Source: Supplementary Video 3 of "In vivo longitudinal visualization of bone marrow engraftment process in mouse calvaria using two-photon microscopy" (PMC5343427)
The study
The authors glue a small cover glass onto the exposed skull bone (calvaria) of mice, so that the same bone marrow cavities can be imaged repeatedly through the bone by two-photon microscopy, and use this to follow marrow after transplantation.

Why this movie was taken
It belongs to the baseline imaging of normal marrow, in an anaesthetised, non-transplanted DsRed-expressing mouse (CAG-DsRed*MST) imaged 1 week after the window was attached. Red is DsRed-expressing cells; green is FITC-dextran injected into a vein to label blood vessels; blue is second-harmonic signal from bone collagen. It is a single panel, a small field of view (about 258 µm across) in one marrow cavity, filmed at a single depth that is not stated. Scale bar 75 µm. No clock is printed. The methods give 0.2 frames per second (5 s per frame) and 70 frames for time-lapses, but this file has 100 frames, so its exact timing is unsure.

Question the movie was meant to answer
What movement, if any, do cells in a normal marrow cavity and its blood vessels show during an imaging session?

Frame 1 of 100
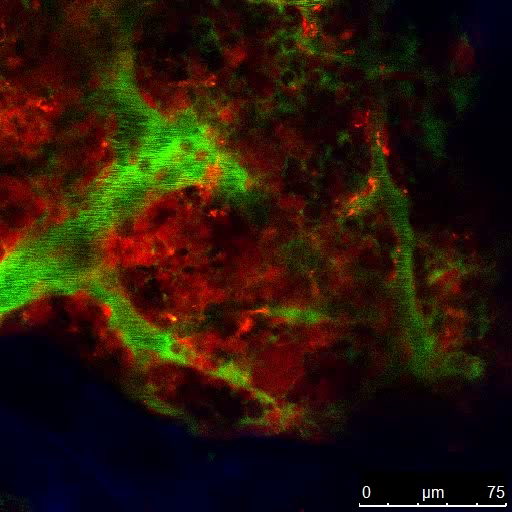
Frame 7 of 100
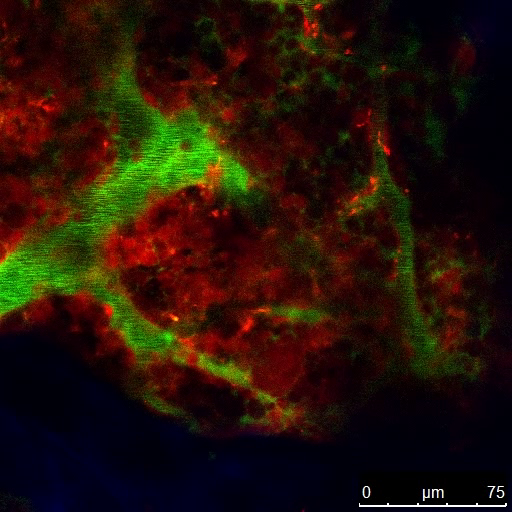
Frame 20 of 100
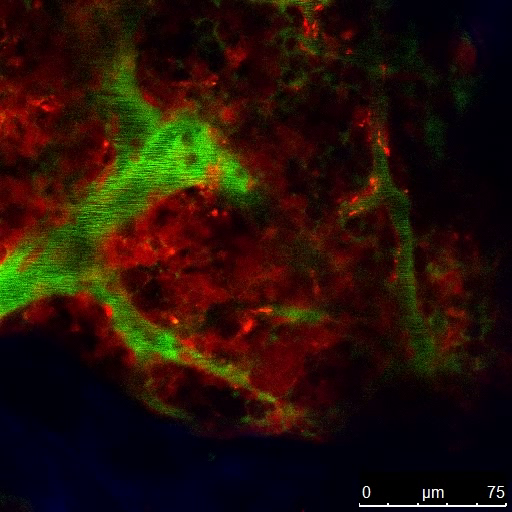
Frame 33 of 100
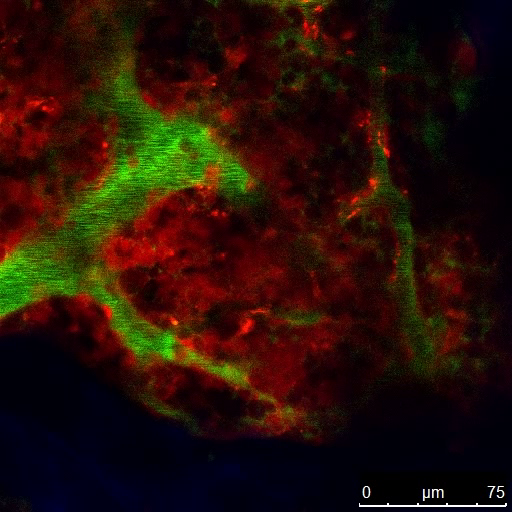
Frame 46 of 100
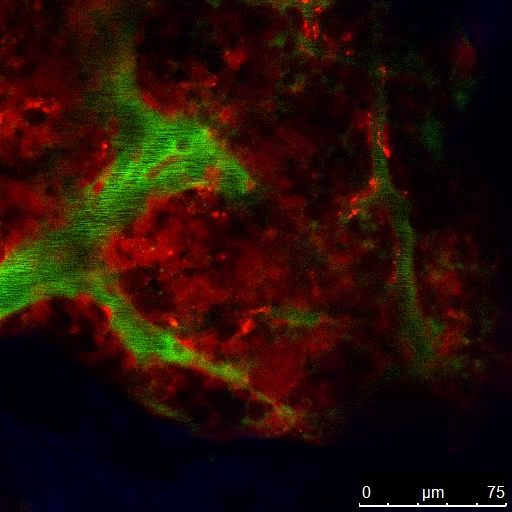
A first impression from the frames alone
Cells leave a narrow vessel one at a time, in separate episodes and very slowly. Seen: DsRed-positive gaps in the plasma column creep toward the wider branch at frames 1-12, 17-24, 27-33 and 58-65, often about 4 µm per frame, with a jump of about 15 µm at frames 32-33. After about frame 96 a gap stays put. Three early episodes are closely spaced, then there is a long pause. Inference: this may be intermittent single-file release controlled by an upstream constriction, cell stiffness or a near-blind segment where cells enter from the marrow. Sparse sampling could also join different cells into an apparent slow track.

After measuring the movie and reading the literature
Cells creep, then speed up, leaving narrow vessel
In one small vessel of a living mouse's skull marrow, red-labelled cells crept slowly and then sped up towards a larger vessel in three of three episodes seen from the start to exit, and in two of the three the change came abruptly at the vessel's local narrow point.

Missing tests come first. Nothing here measures the vessel in three dimensions, identifies the cells, gives line-scan speed or repeats the finding in another vessel, and no speed-against-width fit was run. The cause of the slow motion is therefore untested.

What is seen is solid. DsRed-positive cells in the small lower vessel make continuous tracks toward the wide branch in 4 of 5 detected episodes; in the fifth, at frames 95-100, a cell hardly moves. Two other vessels in the movie gave no such tracks. Drift, saturation and splices do not explain them. Aliasing is unlikely because most steps are shorter than a cell and the cells stay rounded across many scan lines, whereas fast objects appear as oblique streaks. The 13 µm step at frames 32-33 is the weak link. Seconds per frame are as stated in the paper, not verified for this file.

Two corrections to the first reader follow. The motion is not one slow speed: in 3 of 3 episodes followed from start to exit, cells creep at about 1-2 µm per frame and then mostly at 2.4-8. The first episode is not one cell, since two are queued at frames 8-11.

The reader suggested a constriction. The lumen has a local minimum of 5.0-5.8 µm at 58-61 µm along the path, between an 8 µm pocket and a wider exit. Cells sped up abruptly there in 2 of 3 episodes, one cell clearly thinned there (1 of 2 measured), and the last waits just upstream. Against it, event 3 sped up before the neck, cells were already slow in the wide pocket, event 1 stayed slow beyond the neck, and event 3 was already long in the pocket. I hold the neck explanation at about 50%, with crawling and weak flow as rivals.

Origin is open. First signals lie at the upper pocket wall in 3 of 4 starts, but a fixed detector passed threshold in only 1 of 4, and a side branch would look the same. Blocking of flow behind a cell was tested and not supported.

The paper says only that cells migrate along the walls of large vessels; Figs 2 and 4 and the supplement text do not show this vessel. The nearest opened work is slow, deforming neutrophils in lung capillaries. Calvarial sinusoid blood flow, at about 0.2 mm/s, is roughly 75 to 1000 times faster than these cells. What remains new is one vessel in normal marrow with a handful of slow passages.

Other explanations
1. Crawling or rolling on the wall with no role for the neck: about 0.25. For: slow phase 0.2-0.4 µm/s is plausible for crawling (general knowledge); slow motion also in the pocket and, in event 1, beyond the neck; the paper reports wall migration in large vessels. Against: abrupt change at the neck in 2 of 3.
2. Passive carriage in weak flow, with later speed-up from stronger flow nearer the wide branch or a contribution from a side branch: about 0.2. For: event 3's gradual speed-up. Against: the abrupt change in events 2 and 4, and lumen widening would by itself slow flow.
3. Aliasing of unrelated fast cells: about 0.03. Most steps are below a cell length, and cells stay rounded over many scan lines, while fast objects are oblique streaks. The 13 µm link at 32-33 is weak.
4. Focus drift: about 0.02; it would not give directed tracks in one vessel only.
Separate question, where cells enter: wall crossing from the marrow about 0.25; out-of-plane side branch about 0.5; along the in-plane vessel between frames about 0.25. First faint signal is at the upper pocket wall in 3 of 4 events whose start is seen (2-4); event 5 first shows at the neck. The fixed portal detector passed threshold in only 1 of 4 (event 3). Upstream sites: 0 detections.

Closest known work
Nearest opened: PMC12126238 (passages): neutrophils show prolonged transit and deform in lung capillaries under 5 µm. Same: slow passage of cells through a tight vessel. Different: lung, identified cells, many of them. Left as new: a few unidentified DsRed cells doing something similar in one normal calvarial marrow vessel.
PMC5343427 (source; opened): same movie, slow cells in large vessels only.
PMC7156750 (opened): calvarial RBC speeds about 0.2 mm/s in sinusoids, 2 mm/s in arterioles of about 6 µm; no single-file slow cells in the passages read.
PMC2823786 (opened): immature B cells held briefly in marrow sinusoids before release; flow cytometry, no neck or tracks.
PMC8202015 (opened) and PMC4513281 (opened): neutrophil mobilisation and CCR2-dependent egress; no neck transit in the passages read.
PMC3603890 (listing only): model of neutrophil passage through a constriction. PMC8962364, PMC8754422 (listing only): brain capillary stalling.

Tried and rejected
Plugging stops flow behind the cell: upstream row-streak ratio 1.8 in plugged frames, 1.8 in 34-56, 2.4 in 67-93, with event 4 alone low at 1.2; red-tissue control 2.8, so the statistic is not specific to flow. Upstream dextran rose in event 4 but stayed high afterwards, fell through event 1 and was not raised in event 2; in event 3 the cell itself lay in the region. Not supported.
Common entry portal: threshold passed in 1 of 4 starts.
Splice or stage jump: none.
Tracks in other vessels of this movie: 0 in two vessels.
Literature searches for slow single-file transit in marrow vessels: no direct match, open-access titles and abstracts only.

